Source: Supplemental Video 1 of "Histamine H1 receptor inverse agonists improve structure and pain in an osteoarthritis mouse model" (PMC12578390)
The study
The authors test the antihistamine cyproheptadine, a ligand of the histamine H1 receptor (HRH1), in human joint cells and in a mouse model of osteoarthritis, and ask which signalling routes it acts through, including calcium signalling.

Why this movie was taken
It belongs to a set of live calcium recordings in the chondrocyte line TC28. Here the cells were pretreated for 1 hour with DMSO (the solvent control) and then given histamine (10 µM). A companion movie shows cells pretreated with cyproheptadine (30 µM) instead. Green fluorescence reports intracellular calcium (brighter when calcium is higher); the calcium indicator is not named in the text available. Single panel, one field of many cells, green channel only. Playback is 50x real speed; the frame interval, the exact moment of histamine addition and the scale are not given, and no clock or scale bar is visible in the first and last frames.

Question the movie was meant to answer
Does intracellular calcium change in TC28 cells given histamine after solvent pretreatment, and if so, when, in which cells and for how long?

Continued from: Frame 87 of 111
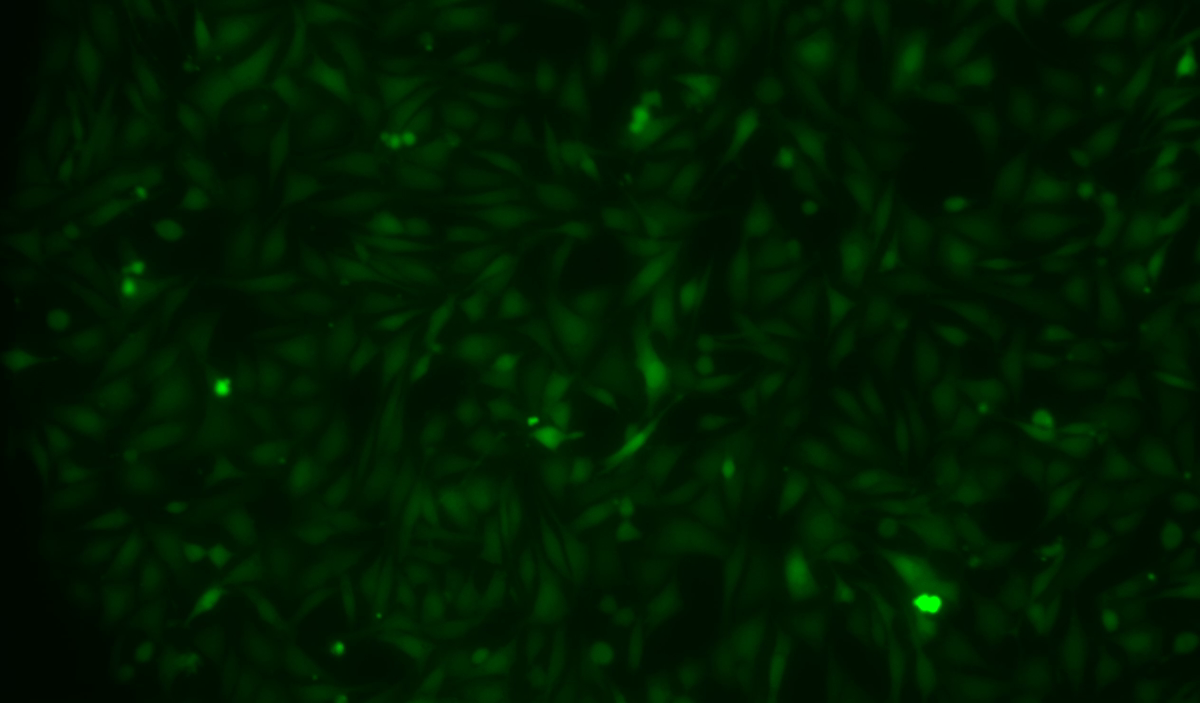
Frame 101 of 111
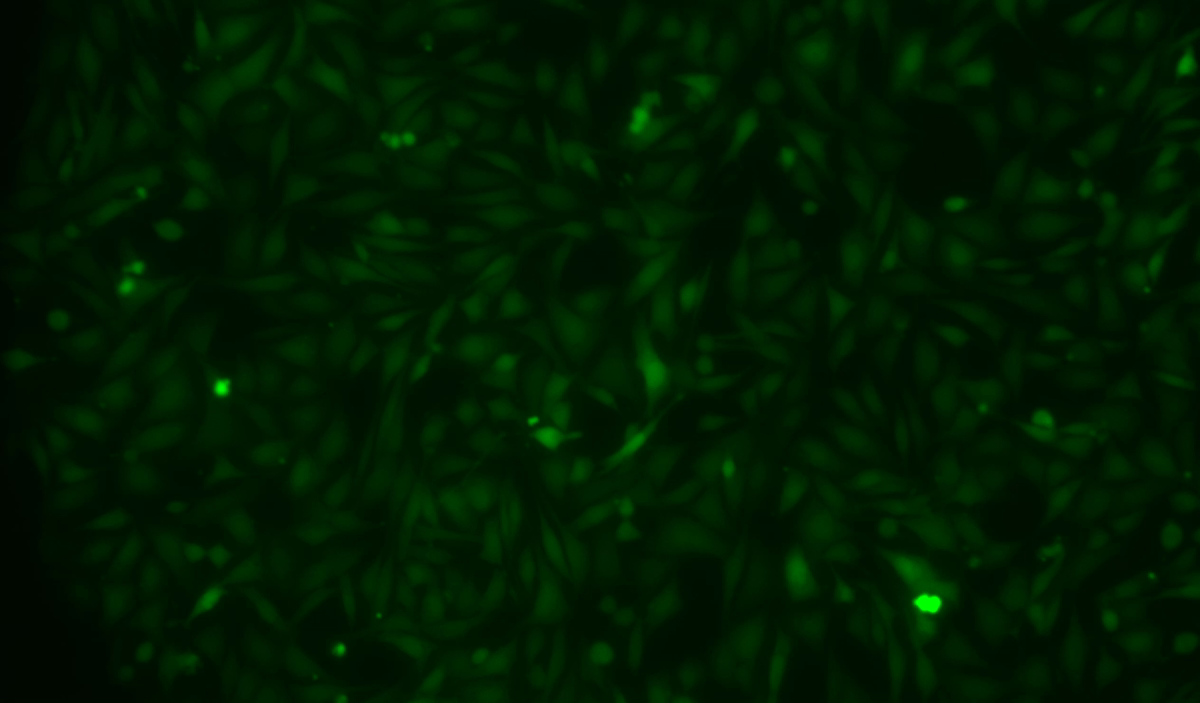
The chondrocytes hold close to their new calcium balance, with only isolated activity left. Most spread cells lose about 1% across these fourteen frames, so pumps are probably still matching whatever small release or entry remains, and the residual dimming could be bleaching alone.

One spindle cell in the lower centre brightens modestly from about frame 89, peaks near frame 93 and then eases, while its neighbours stay flat. The compact cell beside the large gap at upper right also rises again, peaking near frame 98, its second transient since the shared response after the one near frame 52. A little IP3-driven release or entry therefore persists in some cells, and at least one cell repeats itself. Two events so far apart do not show a regular oscillation, and spontaneous events would look the same.

The cell with a single thin process at the left edge is now nearly back to its starting signal, so its long second rise is over. The pair of small cells at lower left, raised at frame 73, has also faded. The curved cell near the centre and the spindle cell below it keep falling slowly but still stand far above where they began.

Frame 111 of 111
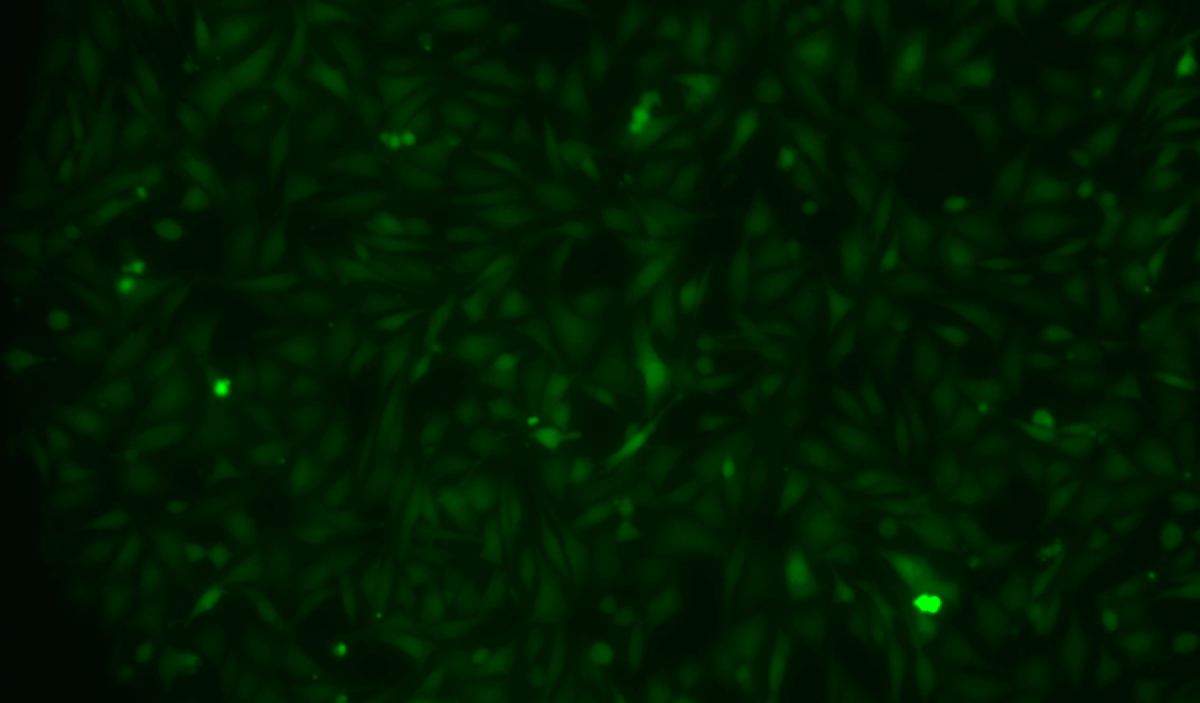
The chondrocytes end the recording near a steady calcium balance, with no new shared release. Most spread cells are unchanged over these ten frames, and the cell with a single thin process at the left edge is almost back to its starting signal. One small cell near the lower edge, right of centre, brightens by about half from frame 104 and is still rising at the end, so sparse single-cell activity persists to the last frame.

Over the movie, nearly every attached cell raised calcium within about four frames, lost half of that rise in about seven more and nine tenths by frame 31. Many cells then showed scattered secondary rises that thinned out. That course fits HRH1-driven store release followed by pumping and fading stimulation, perhaps through receptor desensitisation. This movie shows the calcium response but not its receptor. In the companion recordings solvent alone gives no shared rise and histamine after cyproheptadine gives none at all, which argues against flow and for a cyproheptadine-sensitive route such as HRH1. The typical cell ends about a fifth above its starting signal. Bleaching would lower that figure, so calcium has probably not quite returned to rest.

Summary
TC28 chondrocytes keep cytosolic calcium low by pumping it out or into stores. In other cells, histamine at HRH1 acts through Gq, phospholipase C and IP3 to release those stores. Here the layer is quiet through frame 11. Loose cells jump at frame 12, probably as histamine is added. Calcium then surges in scattered cells at frame 13, in most of the layer at frame 14 and in late cells at frames 15–17, with no visible travelling wave; the typical cell peaks about 3.6 times brighter than at rest. From frame 16 the cells lower calcium together, probably as pumps outpace release and entry. Half of the rise is gone about seven frames after each cell's peak and nine tenths by frame 31, when recoveries have diverged. The layer stops falling near frame 36 and creeps up to a low crest near frame 53, as roughly a quarter of the cells make unsynchronised second rises. These are sparse after frame 60 but continue to the end. At frame 111 the typical cell is still about a fifth above its starting signal. Times are in frames because the interval is not given.

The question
Yes, calcium changes. Frames 12–17 show when and where: every measured attached cell rises, nearly all within about four frames of the disturbance, including many rounded ones. Duration is clear only in frames: a collective peak at 15, a shared fall largely complete by 31–35, and scattered second rises from about 33 to the end. Without a frame interval or the moment of addition, neither latency nor duration can be given in seconds. Histamine is the likely cause of the shared rise: the companion solvent-only recording shows loose cells moving but no shared rise, and in the companion with cyproheptadine no cell brightens by even half. Cyproheptadine blocks other receptors too, so this supports HRH1 without proving it. Bleaching is too slow to explain the fall: the companion signals drop only about 0.1–0.2% per frame, against 6–9% per frame here. The signal is uncalibrated, so absolute calcium remains unknown.

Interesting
1. Neighbouring cells start at different frames (13–17), with no gradient across the field. They could differ in receptor number, phospholipase C or IP3 sensitivity; in HeLa cells phospholipase C isoforms shape such differences (PMC3903530). The stagger is certain, its cause a guess. Faster imaging across histamine doses, followed by receptor staining of the same cells, would test this; a gap-junction blocker would test for relay.

2. Many cells rise again after about frame 33, and a few do so more than once, at irregular intervals. Histamine does this in lung fibroblasts (PMC9478493), through refilled stores and calcium entry. However, scattered cells in the solvent-only companion also flicker, so some of these events may be spontaneous. I am confident of the events, but not that histamine drives each one. Calcium-free medium and late histamine washout would help.

3. A curved cell near the centre and the spindle cell below it stop falling by about frame 29, plateau at a third to a half of their rise and subside slowly after about frame 60, while many rounded responders return to their start. They began only slightly brighter than average, so indicator load is a poor explanation and sustained entry or slow clearance a better one. I am confident of the difference, but not its cause. A ratiometric indicator and blockers of store-operated entry would test it.

